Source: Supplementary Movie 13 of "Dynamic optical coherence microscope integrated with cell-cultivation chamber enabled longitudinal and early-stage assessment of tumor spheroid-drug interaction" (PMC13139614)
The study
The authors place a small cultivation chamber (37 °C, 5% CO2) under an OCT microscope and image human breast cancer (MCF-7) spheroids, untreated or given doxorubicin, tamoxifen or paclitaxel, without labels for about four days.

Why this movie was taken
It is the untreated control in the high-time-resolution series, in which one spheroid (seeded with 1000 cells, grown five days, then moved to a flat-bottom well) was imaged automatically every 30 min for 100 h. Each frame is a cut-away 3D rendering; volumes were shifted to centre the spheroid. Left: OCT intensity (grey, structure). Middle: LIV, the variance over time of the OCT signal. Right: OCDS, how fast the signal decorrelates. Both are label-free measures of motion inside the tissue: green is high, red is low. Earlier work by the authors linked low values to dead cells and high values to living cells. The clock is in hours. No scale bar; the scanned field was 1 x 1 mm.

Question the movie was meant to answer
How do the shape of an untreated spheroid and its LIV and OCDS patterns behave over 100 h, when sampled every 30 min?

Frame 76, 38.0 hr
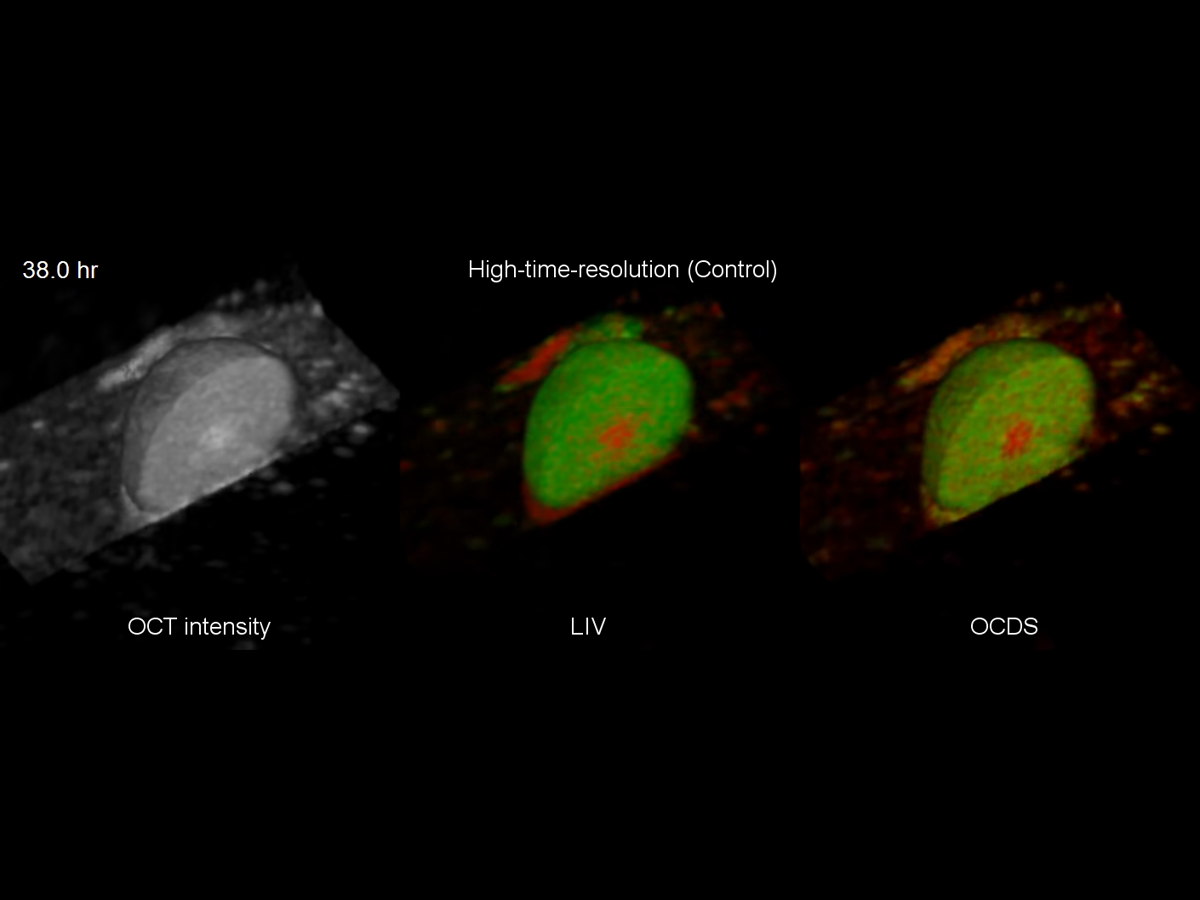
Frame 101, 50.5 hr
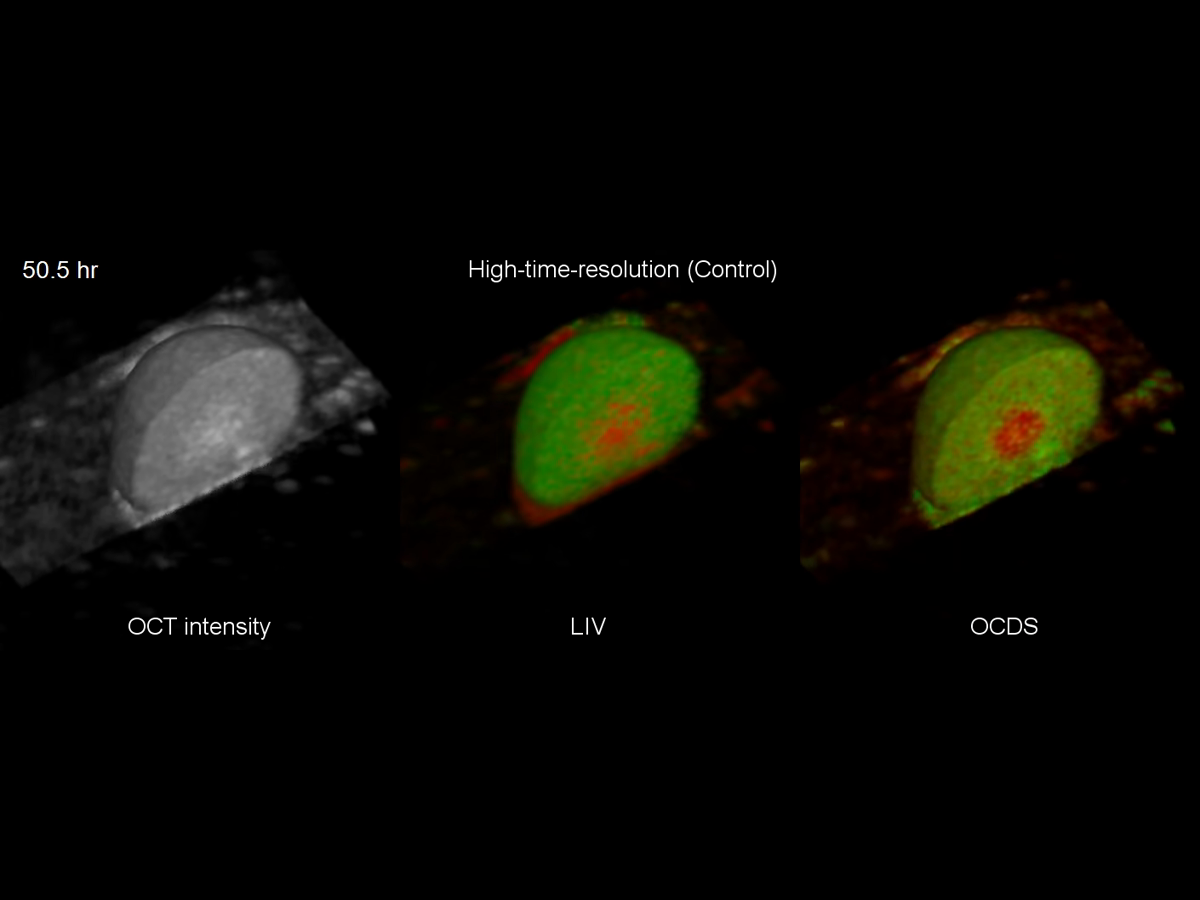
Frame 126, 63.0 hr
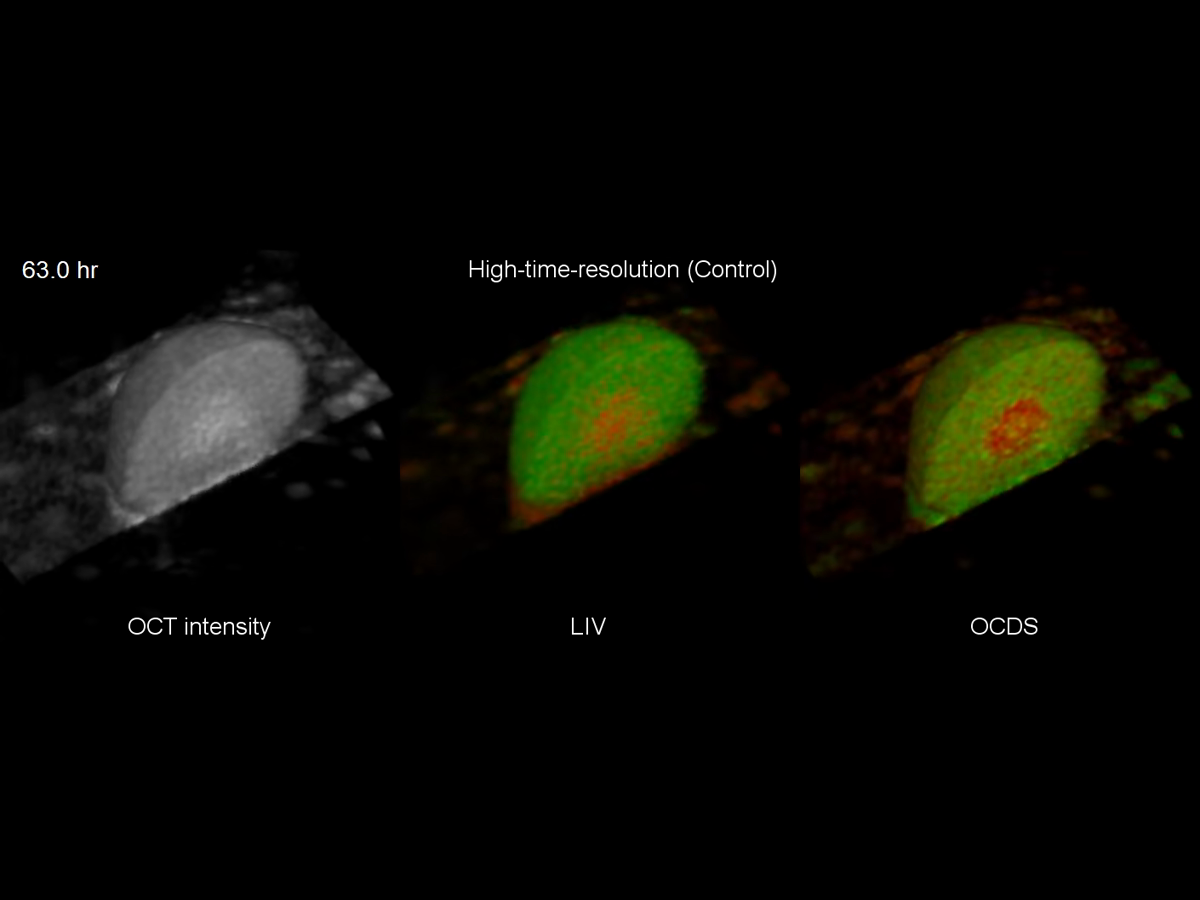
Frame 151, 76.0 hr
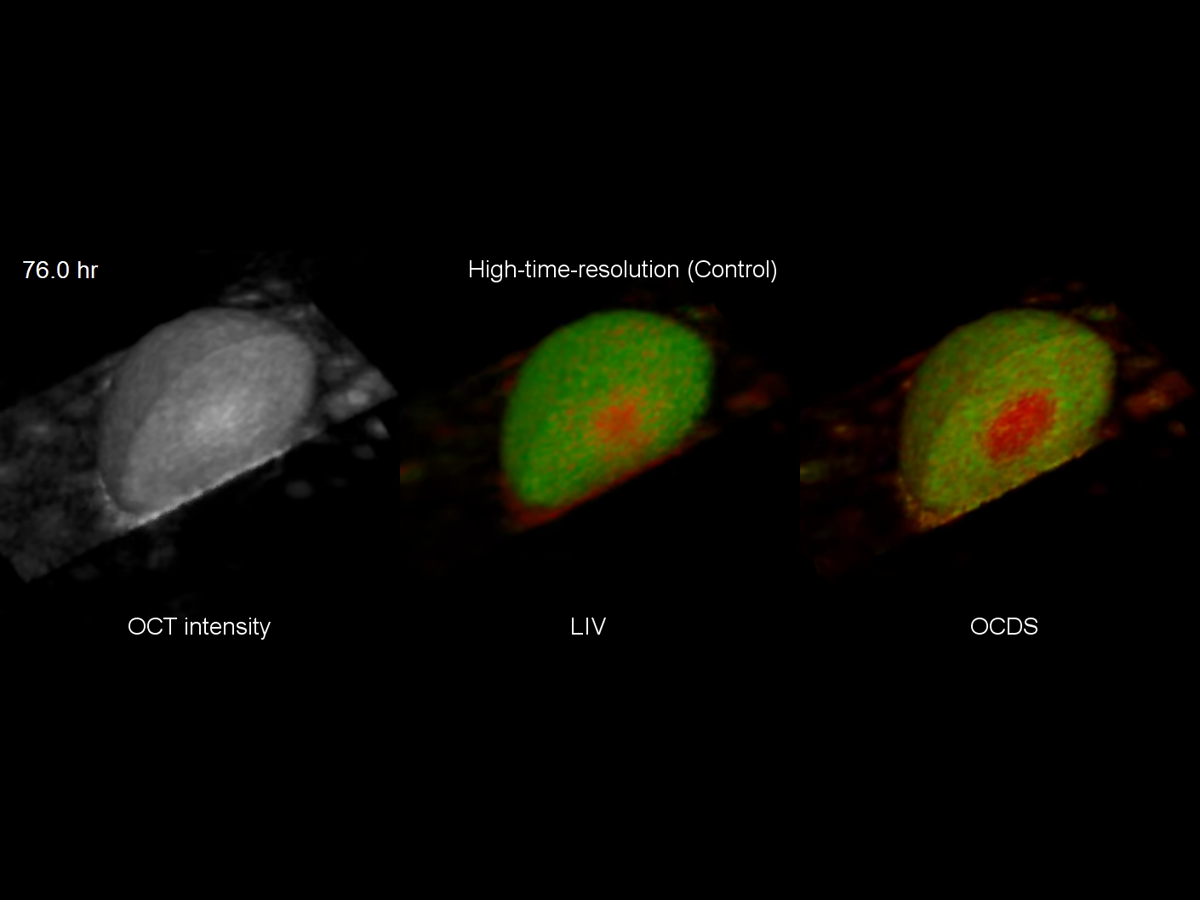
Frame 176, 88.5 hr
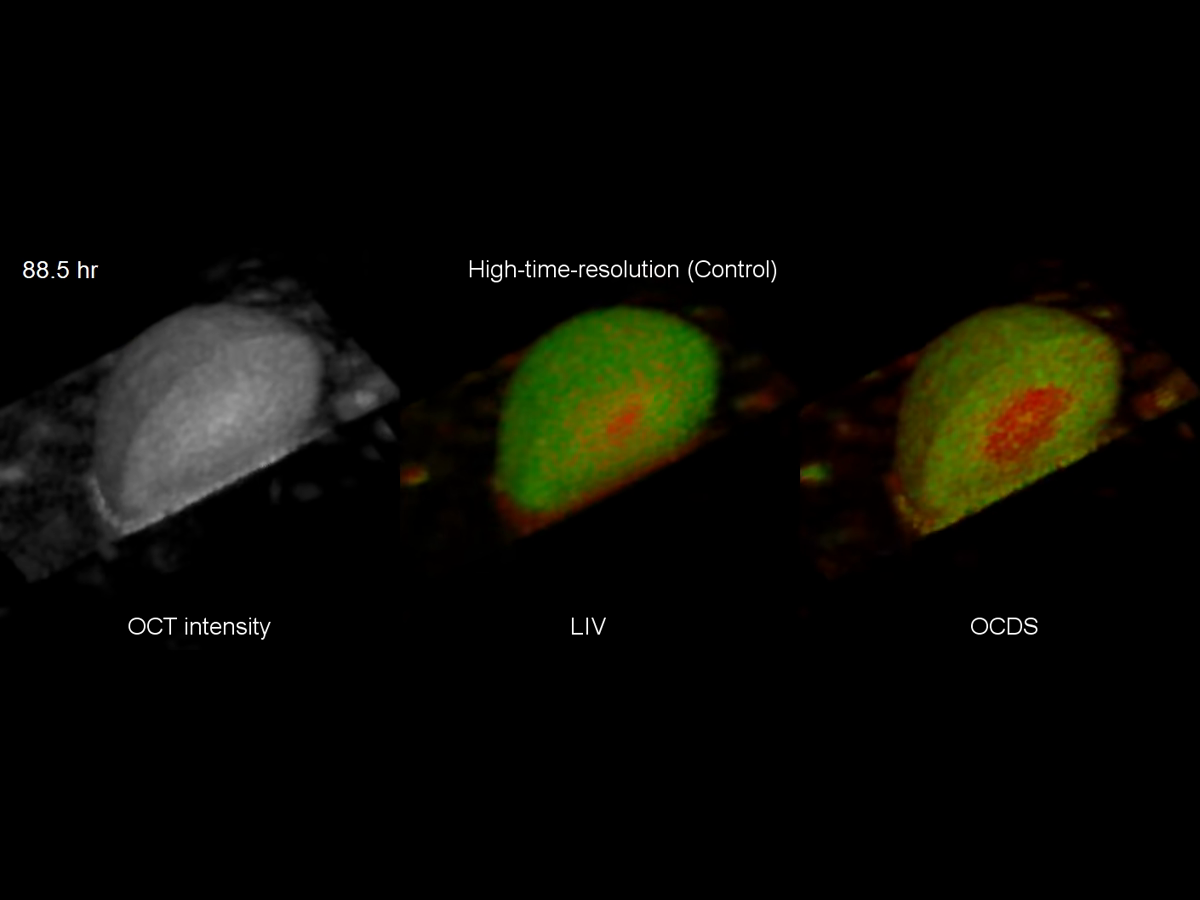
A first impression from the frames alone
An active strip survives beneath the core, where a sealed floor should make supply worst. Frames: from 38 h onward the low-OCDS core lies nearer the floor than the apex, yet a thinner layer with higher OCDS remains beneath it (clear at 38, 68.5, 76 and 91.5 h; base readings at 97 and 100 h are contaminated). Established knowledge: if the floor blocked diffusion across a flat contact, oxygen and nutrients would be lowest at the floor itself, so the quiet zone should reach it. Inference: medium may still reach a curved or loosely seated underside, or floor-contacting cells may survive better through adhesion. The strip also argues against depth or attenuation as the only cause of the low-OCDS core, because deeper tissue still reads active. This complicates the earlier idea that the floor simply blocks supply.

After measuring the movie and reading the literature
Active layer under spheroid's slow core is common
Tumor balls resting on a dish keep a layer of moving, cell-like tissue beneath their slow core, so the quiet zone does not reach the floor; in this one spheroid the layer also weakened late, but a second untreated spheroid did not show that.

No oxygen, viability or contact measurement exists in these data, so why the strip persists is untested. What can be tested is whether it is real and whether it repeats.

It is real. The plate contaminates the bottom of the spheroid: its flicker in the OCDS panel correlates with heights 8, 12 and 16 px at 0.82, 0.52 and 0.21, then vanishes by 20 px. Plate also reads low in LIV while the tissue above reads higher. That leaves a clean band about 18-30 px, roughly 40-70 um, above the floor. There OCDS hue exceeds the core in all 100 frames from 76 to 175 and in 92% of the last 24. A true B-scan, Fig. S8, has the same layout in LIV.

It repeats. Movie 1, a second control, has a strip of 0.47-0.51 over a core of 0.17-0.34 from 40 to 100 h, and the tamoxifen spheroid has one in six of six windows. Paclitaxel is weak and doxorubicin not testable. By eye all five untreated spheroids shown have an internal core. The layer is therefore usual, not special to this movie.

One thing seemed to point to a limiting floor: in the main movie the strip's OCDS falls from 0.53 to 0.39 while tissue at the same height beside it falls only from 0.56 to about 0.50. This did not repeat. In Movie 1 the strip stays level with its sides to 100 h. Even in the main movie LIV falls as much at the top as in the strip. I therefore keep the fading as a description of one spheroid; optical shadow is not excluded.

The first reader's logic is half right. In an illustrative diffusion model, a wide perfect seal puts the worst-supplied zone on the floor, while a sealed disc up to about 100 um in radius leaves it inside. A wide perfect seal is thus disfavoured, if uptake is uniform. A rounded underside with some access is the simplest account; a core inherited from U-bottom culture remains possible. Adhesion has no support and cannot be examined, because contact cells lie in the contaminated layer. Depth alone is rejected, as claimed.

Low OCDS need not mean quiet: the authors show other cores with high LIV or swiftness, and the tamoxifen core had low OCDS with ordinary LIV.

The paper shows the strip but, in the text and figures I opened, does not describe or plot it; Fig. 8 is whole-spheroid only. The nearest opened work, PMC8606131, already reports the core, shell and shell thinning. What remains is a small, height-resolved detail of known zoning.

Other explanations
(a) Floor blur makes the strip: rejected at about 18-30 px by the flicker test and LIV; true below 15 px. About 8% that it explains most of it; volumes were not available.
(b) The core is inherited from U-bottom culture and its place reflects history (about 15%). For: a low-LIV spot at 0 h. Not separable with these data.
(c) Adhesion-aided survival at the floor (about 4%): no evidence, and contact cells lie in the unreadable layer.
(d) Depth or attenuation makes the core (about 3% as full cause): against it, tissue below the core and at equal depth beside it reads higher. Shadowing could still cause the late fading in the main movie.
(e) Low OCDS may not mean quiet (about 5% here). Fig. S9 shows another control core with high aLIV and swiftness, and in the Fig. 5 control the authors mark high core LIV at 100 h with a low-OCDS core. TAM also has low core OCDS with LIV 0.52-0.62. In the main movie LIV is low in the core too.

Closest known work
Nearest, opened in passages: PMC8606131: same group, MCF-7, low LIV/OCDS core inside a high shell, and thinning of the high-OCDS shell over 20 h out of culture. Same zoning; the passages do not separate the underside. Left as new: only the height-resolved separation of underside tissue from floor signal, and its time course in one spheroid.
PMC10858208 (passages opened): same markers, core low zone matched to dead-cell stain, plate removed by hand; no floor-side layer in passages read.
PMC6627619 (passages opened): gas-permeable floor increases growth and oxygenated, Ki-67-positive periphery versus polystyrene; different cells and endpoint sections.
PMC7455028, PMC3899881, PMC6187679: diffusion and necrosis models, abstracts only in search results, not opened.

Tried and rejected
Floor blur as full cause: rejected above about 18 px. Depth alone: rejected. Wide perfect seal: disfavoured in an assumed model only. Late selective fading as a general rule: tested in Movie 1 and not found, so dropped from the main claim. Automatic core columns for TAM and PTX missed the core; re-run with hand-set columns. First profile script crashed. Four searches plus one on floor contact found no matching report; title-and-abstract search does not prove absence. Not run because they need volumes or new experiments: other planes, calibrated OCDS, signal-to-noise, hypoxia probe, live/dead on vertical sections, suspended or gas-permeable culture.

